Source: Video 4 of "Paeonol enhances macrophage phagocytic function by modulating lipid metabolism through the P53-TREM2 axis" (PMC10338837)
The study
The authors culture RAW264.7 mouse macrophages, some with TREM2 or P53 knocked out by CRISPR-Cas9, treat them for 3 days with LPS, with LPS plus the plant compound paeonol, or with neither, and test phagocytosis and lipid metabolism.

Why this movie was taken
It belongs to the set on TREM2-knockout cells and, by its number and order in the text, should show knockout cells given neither LPS nor paeonol. The frames carry no label, so the condition rests on the file number alone. Single panel: cells in greyscale transmitted light, fluorescent bioparticles in green (most likely pHrodo Green zymosan, the type named for the knockout assay). Particles were added just before confocal imaging, one image every 5 s for 30 min (360 frames). No scale bar or clock.

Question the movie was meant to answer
How do macrophages lacking TREM2 behave towards particles around them, in shape, movement and any uptake, over half an hour?

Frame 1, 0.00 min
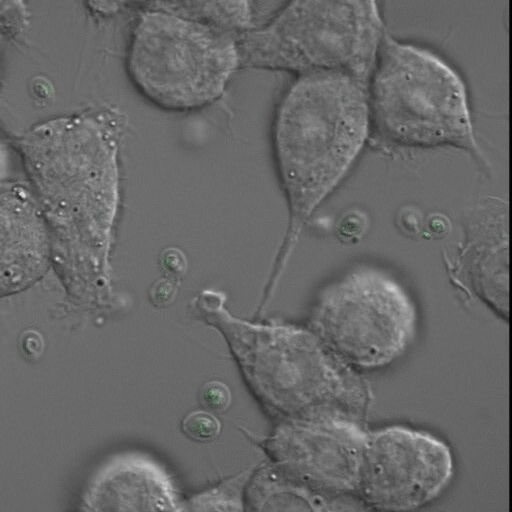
These are RAW264.7 macrophages, presumably lacking TREM2 and otherwise untreated, at the start of an encounter with yeast-wall particles, most likely zymosan. A macrophage normally probes its surroundings with actin-driven filopodia and ruffles. When receptors bind a particle, actin pushes the membrane around it as a cup, which closes into a phagosome that then acidifies. In other work, zymosan is recognised mainly by Dectin-1, with TLR2 and complement receptor 3 contributing, whereas TREM2 binds lipids and apoptotic cells and signals through DAP12 and Syk. Losing TREM2 might therefore weaken uptake without abolishing it. If the label is pHrodo, its brightening would report acidification, not contact alone.

At this moment the clearly identifiable particles lie free between cells, singly or in small groups, with a weak signal that fits particles not yet in an acid compartment. The cells are adherent but varied: some rounded, some spread, several clustered. One spindle-shaped cell extends a long, thin process to the central cluster, where a neighbour carries a ring-like ruffle at the tip of a short arm, close to a particle pair but not holding it. Fine filopodia fringe several cells. The small refractile bodies inside them are probably lipid droplets or vesicles; they carry no particle signal.

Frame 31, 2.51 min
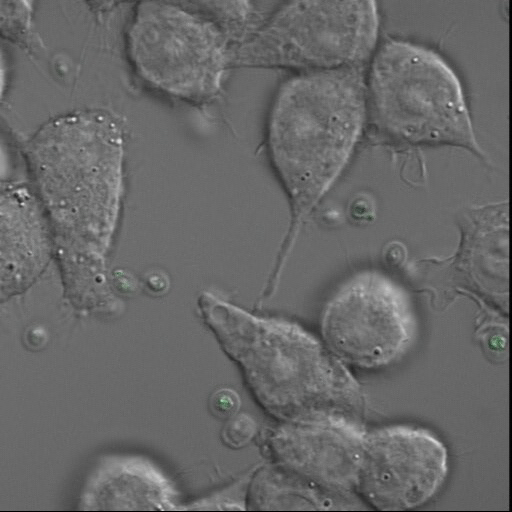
The macrophages are actively sampling their surroundings, but none has clearly taken up a particle. In the central cell, the ring-like ruffle at the tip of the arm rounds up within the first minute or so and is then drawn into the arm, which broadens around it and leaves a smooth, oval vacuole with no particle signal. This is most likely a macropinosome: an actin-driven circular ruffle closing over fluid. An unlabelled or poorly labelled particle cannot be excluded, since a fresh phagosome could also stay dim before it acidifies.

The cell at the right edge spreads thin, curved protrusions toward a nearby particle, and another of its processes lies against a brighter particle that arrived after about 1.5 min. The upper-right cell extends looped filopodia. These suggest that actin remodelling remains vigorous if TREM2 is indeed absent. Several particles shift and tumble, including a pair now beside the elongated left cell, probably by drift; their flickering signal follows focus, so it does not show acidification.

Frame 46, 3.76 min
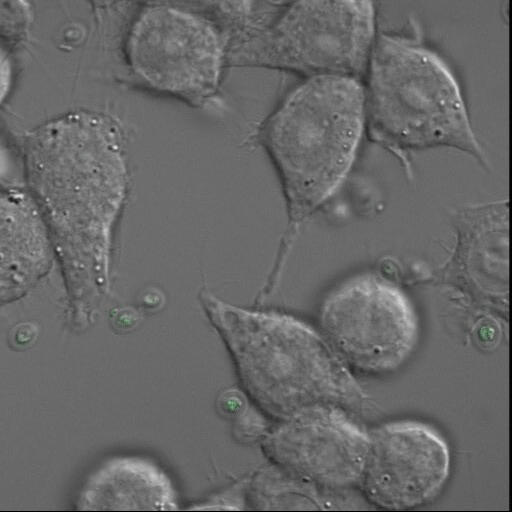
The macrophages keep probing without completing an uptake: thin extensions form and withdraw within about a minute, as expected of fast actin turnover. The right-edge cell pushes one thin process further toward the particles beside the rounded cell by about 3.2 min, then its in-focus part shortens. A blurred particle now lies near its tip, so contact is possible, but no cup is visible. A second particle stays at this cell's lower processes, perhaps tethered, still outside.

The upper-right cell folds its looped filopodia into a single spike, while the spindle-shaped cell sprouts a tuft of fine filopodia from its side. The elongated left cell narrows its lower end and broadens above, probably through actomyosin contraction; the adjacent particles remain free.

In the central cell, the vacuole moves slightly toward the cell body as the arm tapers. It still carries no particle signal, which favours a macropinosome travelling inward. The particle beside this cell drifts a little closer but remains outside.

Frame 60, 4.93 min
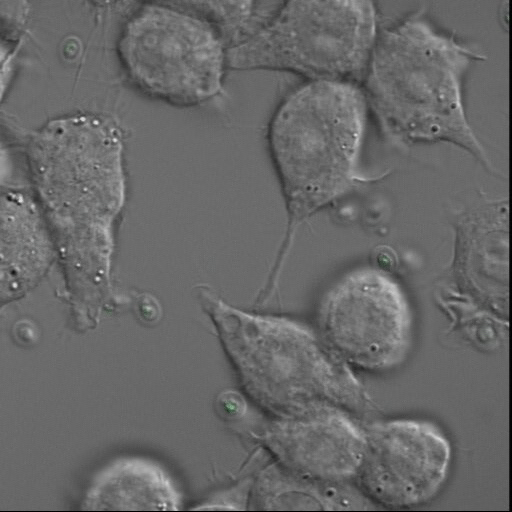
The macrophages shift their actin-driven protrusions to new sites, but uptake is still not evident. The upper-right cell withdraws its lower spike by about 4.2 min, then raises short spikes and ruffles along its opposite, upper side. The spindle-shaped cell loses its filopodial tuft, rounds its body and extends a thin, curved sheet from the other flank, distinct by 4.8 min. The sheet rises above the nearby particle group without enclosing it; whether the particles directed it is unclear.

The right-edge cell no longer shows its long process toward the rounded cell, but throws folds beside the particle at its lower margin. This could be early engagement, though no closed cup is visible and the particle's signal falls, more likely from focus than uptake.

In the central cell, a second vacuole becomes clearer beside the first, also without particle signal, consistent with continuing macropinocytosis or vacuole swelling. The particle beside this cell remains outside.

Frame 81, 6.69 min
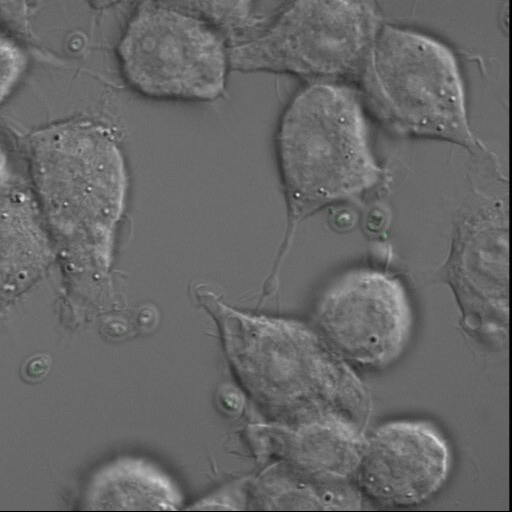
The macrophages now concentrate their protrusions around particles, but contact does not become uptake. The right-edge cell keeps folding beside the particle at its lower margin until about 6.3 min. The particle loses signal while the folds surround it, yet stays visible throughout as a bright, blurred body, so it has left focus rather than been captured. The folds then disappear, as expected when actin disassembles without closing a cup, leaving a smooth margin with the blurred particle at its edge and a small, round, unlabelled profile inside, probably a macropinosome.

The rounded cell raises fine processes after about 5.5 min, then a thin fold beside a blurred particle. The sharp particle at its edge also blurs by about 5.8 min without being enclosed, consistent with a shift in height.

The spindle-shaped cell shortens its curved sheet into a ruffled corner that reaches the particle pair, probably making contact; the pair brightens as it comes into focus, so acidification is not shown.

The upper-right cell smooths its spiky margin, while the central cell forms another looped ruffle at its arm tip, consistent with continued macropinocytosis.

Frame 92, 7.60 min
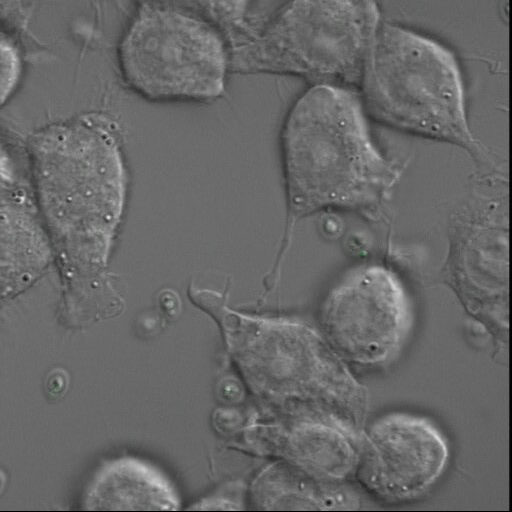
The macrophages keep building ruffles and sheets, but the particles beside them mostly slip away rather than being drawn in, so contact is not turning into capture. The spindle-shaped cell raises spikes from its ruffled corner from about 7.2 min, yet the right-hand particle of the pair moves away from that corner, together with its small labelled fragment. The elongated left cell re-spreads its narrowed end into a thin lamella, probably by Arp2/3-driven actin growth, while its neighbouring particles move off.

The central cell opens its arm-tip ruffle into a two-horned, cup-like sheet by 7.6 min. It holds no visible particle, so this again favours macropinocytosis. Its lower neighbour heaps up bright ruffles, and from about 7.1 min a large, blurred particle reappears beside them, outside the cell. It is probably the one that lost focus there in the first minutes, so it had been hidden rather than taken up.

The right-edge cell's particle stays blurred just beyond the smooth margin, not enclosed. The rounded cell gains a refractile body without particle signal, probably a droplet or vesicle moving into focus.

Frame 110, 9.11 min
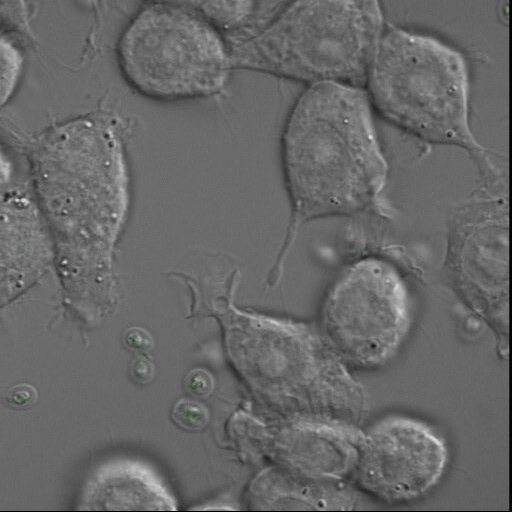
The macrophages now direct their most vigorous ruffling at one particle, but uptake is still unproven. The rounded cell raises curved folds from about 8.4 min beside the particle with the labelled fragment, while the spindle-shaped cell lowers a thin, streaked veil toward the same spot. By 9.1 min the particle is blurred and its signal nearly lost. This could be early engulfment, but it may simply be leaving focus, as its neighbour did after 8.4 min; no closed cup or brightening supports acidification.

The central cell expands its two-horned ruffle into a broad, thin fan, probably by Arp2/3-driven branching, with a vacuole still at its base. The fan holds no particle, and both particles beside this cluster drift away, so they were not firmly bound.

Other protrusions are short-lived. The upper-right cell's filopodium reaches the spindle-shaped cell at about 8.1–8.4 min, then shrinks to a stub; the elongated cell withdraws its lamella; and the spindle-shaped cell's long process thickens as its fine tip retracts from the central cell.

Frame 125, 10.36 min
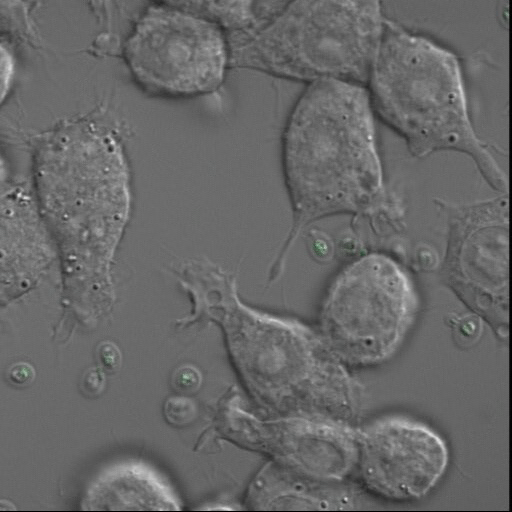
The macrophages keep remodelling their edges, but the particles they worked on remain outside, so the last ruffling bout ended without capture. The particles between the spindle-shaped and rounded cells are back in focus by 9.36 min, one still with its labelled fragment. My suggestion of early engulfment is therefore not supported; they had most likely changed height. The rounded cell flattens its folds, while the spindle-shaped cell replaces its veil with a tuft of finger-like ruffles by 10.2 min, close to the particles without enclosing them.

The right-edge cell's particle comes back into focus outside the margin, with a small attached body. It has stayed beside this cell while other particles drift, so it is probably tethered without triggering a cup.

The central cell shrinks its fan into short, ragged ruffles, and a second unlabelled vacuole lies beside the first at about 10.2 min, consistent with macropinocytosis. Its lower neighbour draws its ruffled lobe into a tapered arm with a forked tip, yet the nearby particles drift away. The upper-right cell broadens its stub and thickens its long process.

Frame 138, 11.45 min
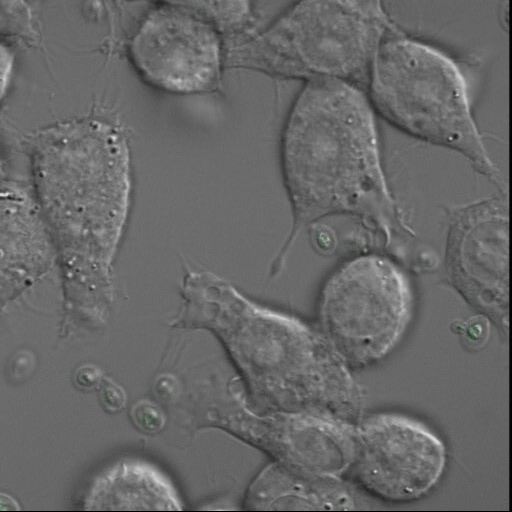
The macrophages now push new membrane toward particles, again without a completed uptake. The central cell's lower neighbour gives the clearest response: between about 10.5 and 10.9 min its forked tip flattens into a broad, very thin lamella, probably by Arp2/3-driven branching, which spreads up to the particle pair. The two particles shift outward rather than being wrapped, either nudged or drifting. One dims as the other brightens, which follows their focus rather than acidification.

The central cell folds its ragged ruffles into a blunt lobe by about 10.9 min, with a pale, rounded compartment forming at the tip beside the two vacuoles. None carries particle signal, so fluid uptake remains the best reading. Fine fibres from the lobe's lower corner reach toward the upper particle and may tether it. A ring-like profile without particle signal appears between this cell and its neighbour at about 11.1 min, perhaps another circular ruffle.

The spindle-shaped cell condenses its tuft into curved folds over the blurred particle near the rounded cell, a possible cup, not visibly closed. The upper-right cell withdraws its stub and smooths its margin.

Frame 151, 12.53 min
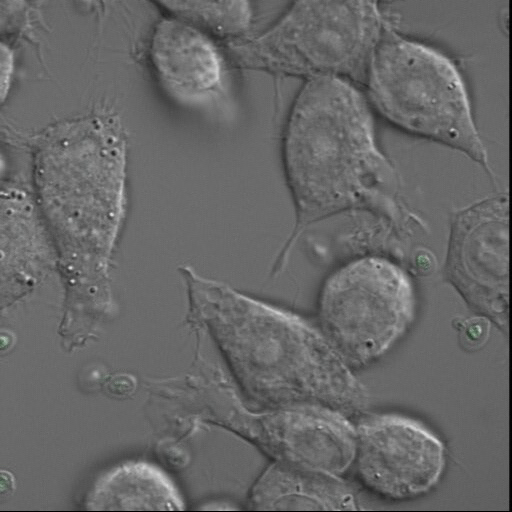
The macrophages convert broad sheets into folds and narrow processes, bringing membrane against particles, but no internalised particle is evident. The central cell's lower neighbour gathers its lamella into ruffles from about 12.0 min and sends a thin process toward a particle of the neighbouring pair. At its lower margin, another particle lies blurred against bright folds, and the one above it is no longer distinct. This could be early engulfment, but overlap or loss of focus would look the same.

The central cell draws its blunt lobe to a point by 12.2 min while its vacuoles flatten and become faint, fitting retraction by actomyosin and perhaps macropinosome shrinkage.

The spindle-shaped cell replaces its curved folds with a ragged fringe and bulges at the adjacent flank; no closed cup follows. The particle near the rounded cell brightens as it sharpens, so acidification is not shown.

The uppermost rounded cell narrows as a blurred lobe enlarges below it, probably contracting and shifting into a raised protrusion.

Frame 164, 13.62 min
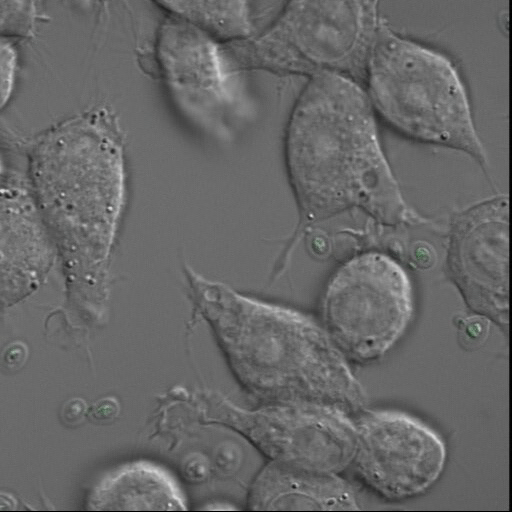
The macrophages pull exploratory sheets back into compact ruffles and processes, and the particles they approached stay outside. The central cell's lower neighbour gathers its thin lamella into a ragged, horned rim from about 13.0 min, as expected when actin assembly at the edge gives way to retraction and folding. The particle pair drifts off, and two particles now sit clear of its lower margin, so the early engulfment I suggested there is not supported.

The spindle-shaped cell consolidates its ragged fringe into a smooth, tapered process directed at the right-edge cell. Its unlabelled vacuole becomes rounder and clearer, probably a macropinosome, although focus may contribute. A particle sharpens beside its long process by 13.3 min, next to folds that do not enclose it.

The central cell's tip vacuole looks round again, which weakens my suggestion of shrinkage. The elongated left cell withdraws its ruffled end, leaving a thin loop and a fine fibre, while the uppermost rounded cell enlarges its raised lobe and puts out a flat veil on the opposite side.

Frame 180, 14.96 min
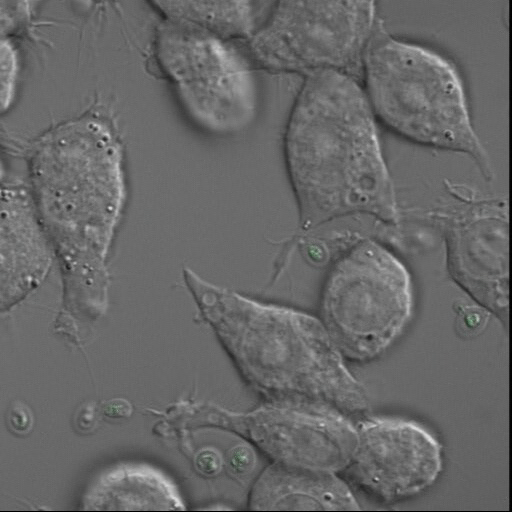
The macrophages retract earlier protrusions and put new ones toward particles, still without a demonstrable capture. The rounded cell changes most: the looped ruffles on its upper side merge into a thin, textured sheet, and the cell draws up toward it by 14.96 min, probably as actin pushes the edge forward. The sheet reaches the particle beside the spindle-shaped cell's long process but does not visibly enclose it; the particle's signal dips and recovers with focus. The particle on the other side blurs after about 14.1 min but stays visible as a soft, bright body beside the cell, so it has changed height rather than been taken up.

The central cell's lower neighbour folds its horned rim into fingers by 14.3 min, then into a compact arm with a thin spike pointing at a drifting particle pair, not clearly touching it. The two particles below stay outside, their brightening matching sharper focus.

The spindle-shaped cell shortens its tapered process, and a smaller unlabelled vacuole becomes clearer beside the first. The right-edge cell raises a looped ruffle, while the uppermost rounded cell's blurred lobe becomes a smooth dome, perhaps settling.

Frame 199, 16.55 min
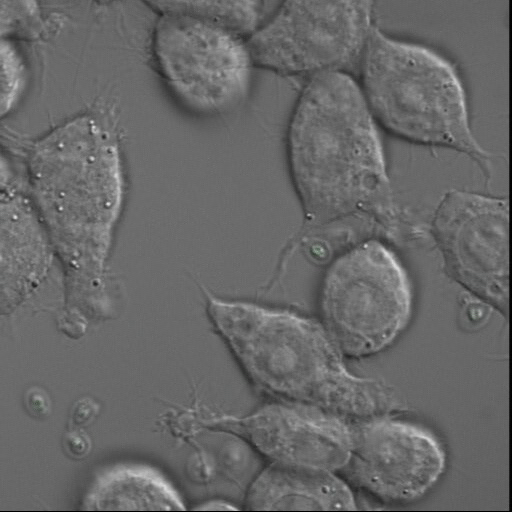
The central cell reverses its direction of extension, which suggests that its actin assembly has switched from the arm to the opposite end. The pointed arm shortens from about 15.7 min and by 16.0 min trails a fine retraction fibre, as expected when actomyosin pulls in a tip that still adheres. Its vacuoles, still without particle signal, end up close to the cell body. At the other end, a rough, ruffled lobe spreads over the neighbouring cells by 16.3–16.5 min, toward no visible particle, so this looks like repolarisation rather than capture.

Its lower neighbour thins its arm into a stalk ending in a knot of filopodia. One thin process reaches, or overlies, a particle below; both particles there blur and lose signal, so tethering is possible but uptake is not shown.

The right-edge cell replaces its looped ruffle with a broad, angular lamella, while the particle at its lower margin stays outside. The particle between the spindle-shaped and rounded cells also remains unenclosed. The uppermost rounded cell draws its dome into a rounder shape.

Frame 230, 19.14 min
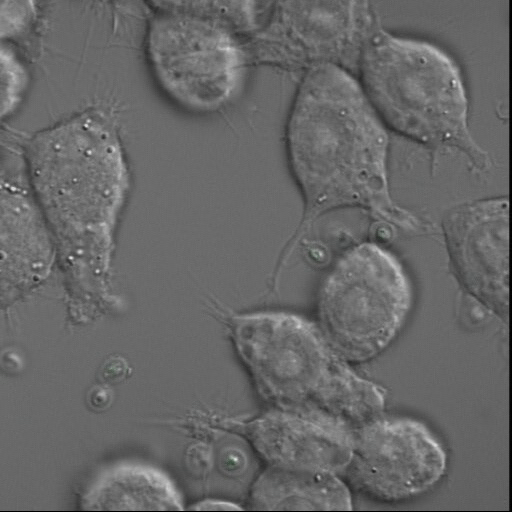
The central cell completes the reversal seen earlier: its old arm keeps withdrawing, while the opposite lobe becomes its most active end. The former tip draws in to a blunt corner with splayed retraction fibres, and a cluster of vacuoles without particle signal stands out there, probably macropinosomes carried back with the arm. The new lobe thickens from a flat, rough sheet to a sharp-edged lobe by 17.9 min and raises an upright fold that shrinks by 19.1 min, with no particle nearby.

A particle becomes distinct by about 18 min between the spindle-shaped and rounded cells. It is most likely the blurred body that had lain just above the rounded cell since the earlier folding bouts, so neither cell had taken it up. It now lies against the spindle-shaped cell's lower process, perhaps tethered, with no cup visible.

The lower neighbour stretches its knot of filopodia into a tuft with long fine fibres; the particle beneath brightens as it sharpens, so acidification is not shown. The upper-right cell shortens its long process into stubby spikes.

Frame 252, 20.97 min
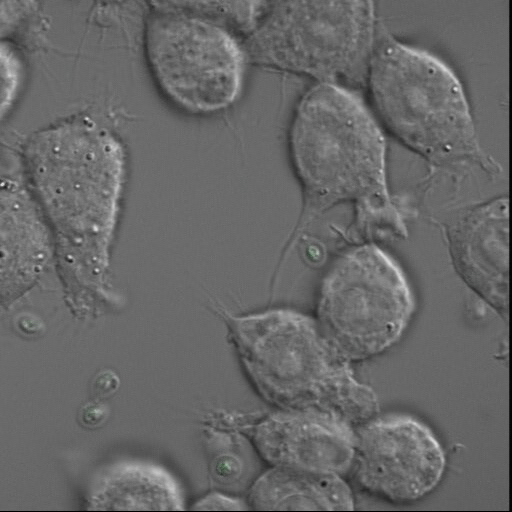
The spindle-shaped cell now arches membrane over a particle, its closest approach to a phagocytic cup so far, but does not enclose it. It withdraws the process reaching toward the right-edge cell and, from about 20.06 min, folds membrane beside the particle held near that process. By 20.4–20.97 min the sheets form a horned, cup-like edge, as expected if receptor contact drives local actin growth. The particle's signal falls to background by about 20.3 min, yet it stays visible as a bright, blurred body beneath the horned edge, so it has left focus and is not shown to be inside. The cell body also draws away from its upper neighbours toward this site, with its older unlabelled vacuole near the base of the folds, suggesting a whole-cell pull by actomyosin. The particle by its long process stays outside.

The upper-right cell spreads its spikes into a thin, fibrous fringe. The lower neighbour shortens its filopodial tuft; one particle beneath blurs after about 19.8 min but remains visible against the tuft, so it is perhaps tethered rather than captured. The central cell rounds its new lobe.

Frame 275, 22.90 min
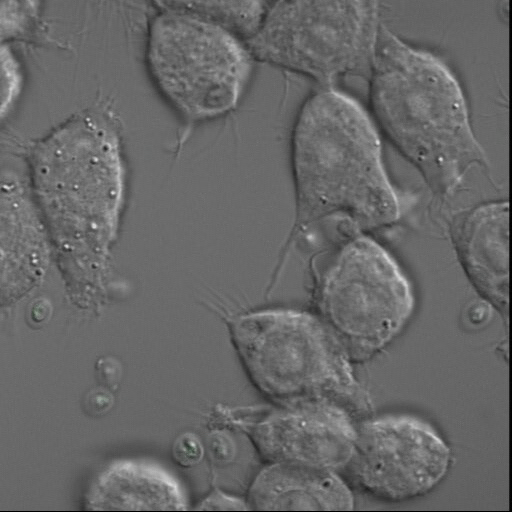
The spindle-shaped cell collapses its cup-like folds into a smooth lobe without enclosing the particle, so this attempt most likely fails. The horned sheets merge by about 21.9–22.2 min, as expected when actin-rich ruffles fall back. From about 22.0 min the particle lies as a bright, blurred body just outside the lobe's lower corner, against the rounded cell. The rounded, granular compartment inside the lobe carries no particle signal and continues the unlabelled vacuole seen there before, so it is probably a macropinosome.

From about 22.2 min, the same cell spreads a thin, curved sheet toward the particle by its long process. That particle shifts toward the cell while blurring and losing signal; early engagement is possible, but height change is not excluded. The rounded cell raises a thin fold nearby.

The uppermost rounded cell grows a tapered spike and shows a large vacuole near its base, so far without detectable particle signal. The upper-right cell gathers its fringe into a webbed process. Two free particles lie beneath the lower neighbour's tuft, so neither was captured there.

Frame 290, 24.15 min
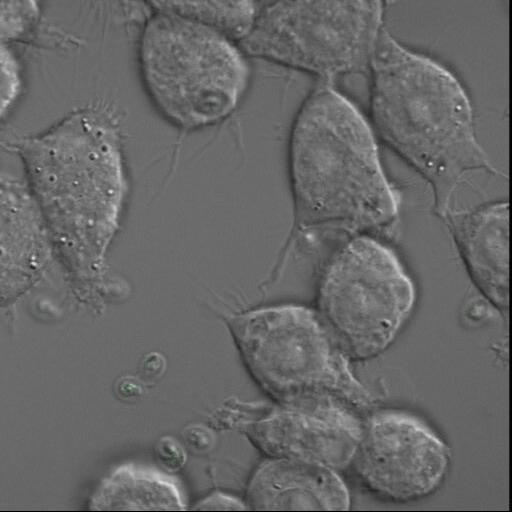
The uppermost rounded cell now gives the first evidence of a particle inside a cell. It draws in its spike, leaving long, fine fibres, while its vacuole becomes larger and clearer around an oval body. From about 23.7 min that body carries a faint particle signal, absent from the rest of the cell. It is probably a particle in a phagosome, taken up before it came into view, since no cup is seen here. The signal is weaker than that of free particles in focus, so acidification is not shown.

The spindle-shaped cell pulls back the sheet it had spread toward the particle by its long process. The sheet's looped end shrinks by about 23.6–23.7 min, probably as actin assembly slows. The particle remains blurred at the process base, perhaps tethered. At the opposite corner, a raised ruffle swells until about 23.3 min and then shrinks, while the particle from the failed cup stays blurred just outside that corner.

The upper-right cell rounds its webbed process into a short veil, then narrows it from about 23.6 min into a stalk that reaches the right-edge cell, toward a neighbour rather than a particle. The free particles beneath the lower neighbour drift away.

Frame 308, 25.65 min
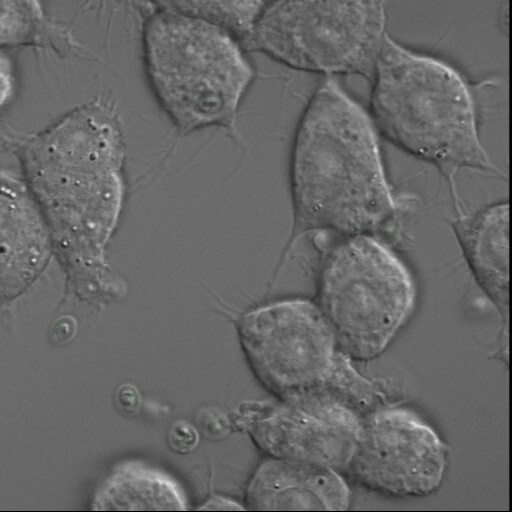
The spindle-shaped cell starts a new cup around the particle waiting at its corner. From about 25.0 min a curved membrane edge arcs around this blurred particle, and finger-like ruffles rise beyond it by 25.65 min, as expected if bound receptors restart local actin growth. A trace of particle signal returns there as the particle nears focus; closure is not yet visible.

By its long process, a bright, wedge-shaped profile at 25.4 min is rounded by 25.65 min beneath a thin, curved strand. This is probably the other particle, still blurred, with membrane touching it.

The uppermost rounded cell grows angular, with fine fibres at its corners. The signal in its vacuole strengthens and stays with the oval body inside, supporting a particle in a phagosome; clearer focus could explain the rise.

The upper-right cell thins its stalk and veil until about 25.15 min; by 25.4 min only slender strands span to the right-edge cell, probably adherent remnants or renewed filopodia. It then raises a spike on its free side. The lower neighbour's filopodial knot comes up to, or overlies, a blurred particle, so tethering is possible. The elongated left cell broadens its lower end while a nearby particle remains free.

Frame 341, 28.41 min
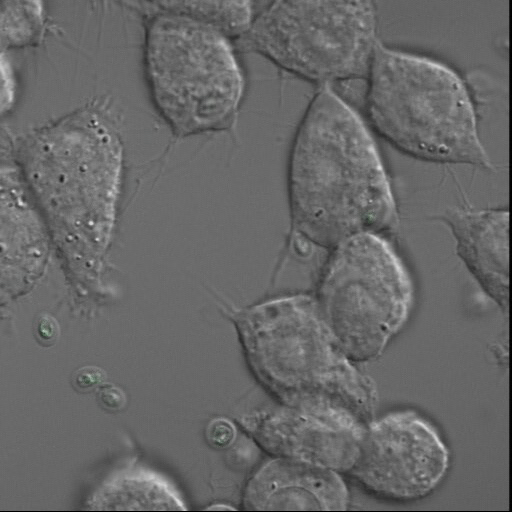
The spindle-shaped cell now takes in the particle at its corner, the clearest uptake in this movie. Between about 25.7 and 27.0 min the particle moves from the outer edge of the finger-like ruffles to inside the cell outline, sharpening on the way. By about 26.8 min a dark, rounded rim surrounds it, and the ruffles collapse into a smooth margin, as expected once a cup closes and its actin disassembles. The particle lies apart from the older unlabelled vacuole, so that vacuole is not its phagosome. It then moves further inward. Its signal weakens around 27.5–27.9 min and recovers by 28.41 min, no stronger than before uptake, so acidification is not shown; a particle pressed above or below the cell is still not fully excluded. A smaller spot of signal at the same cell's lower margin lasts only from about 25.6 to 26.3 min, perhaps a fragment passing through focus.

The uppermost rounded cell keeps its labelled body, brightest near 27.0 min and dimmer by 28.3 min.

At the spindle-shaped cell's long process, the other particle sharpens by 27.9–28.4 min, outside but close while free particles drift, so it is probably tethered. The upper-right cell curls its spike into loops, then withdraws them. The elongated left cell tapers its lower end.

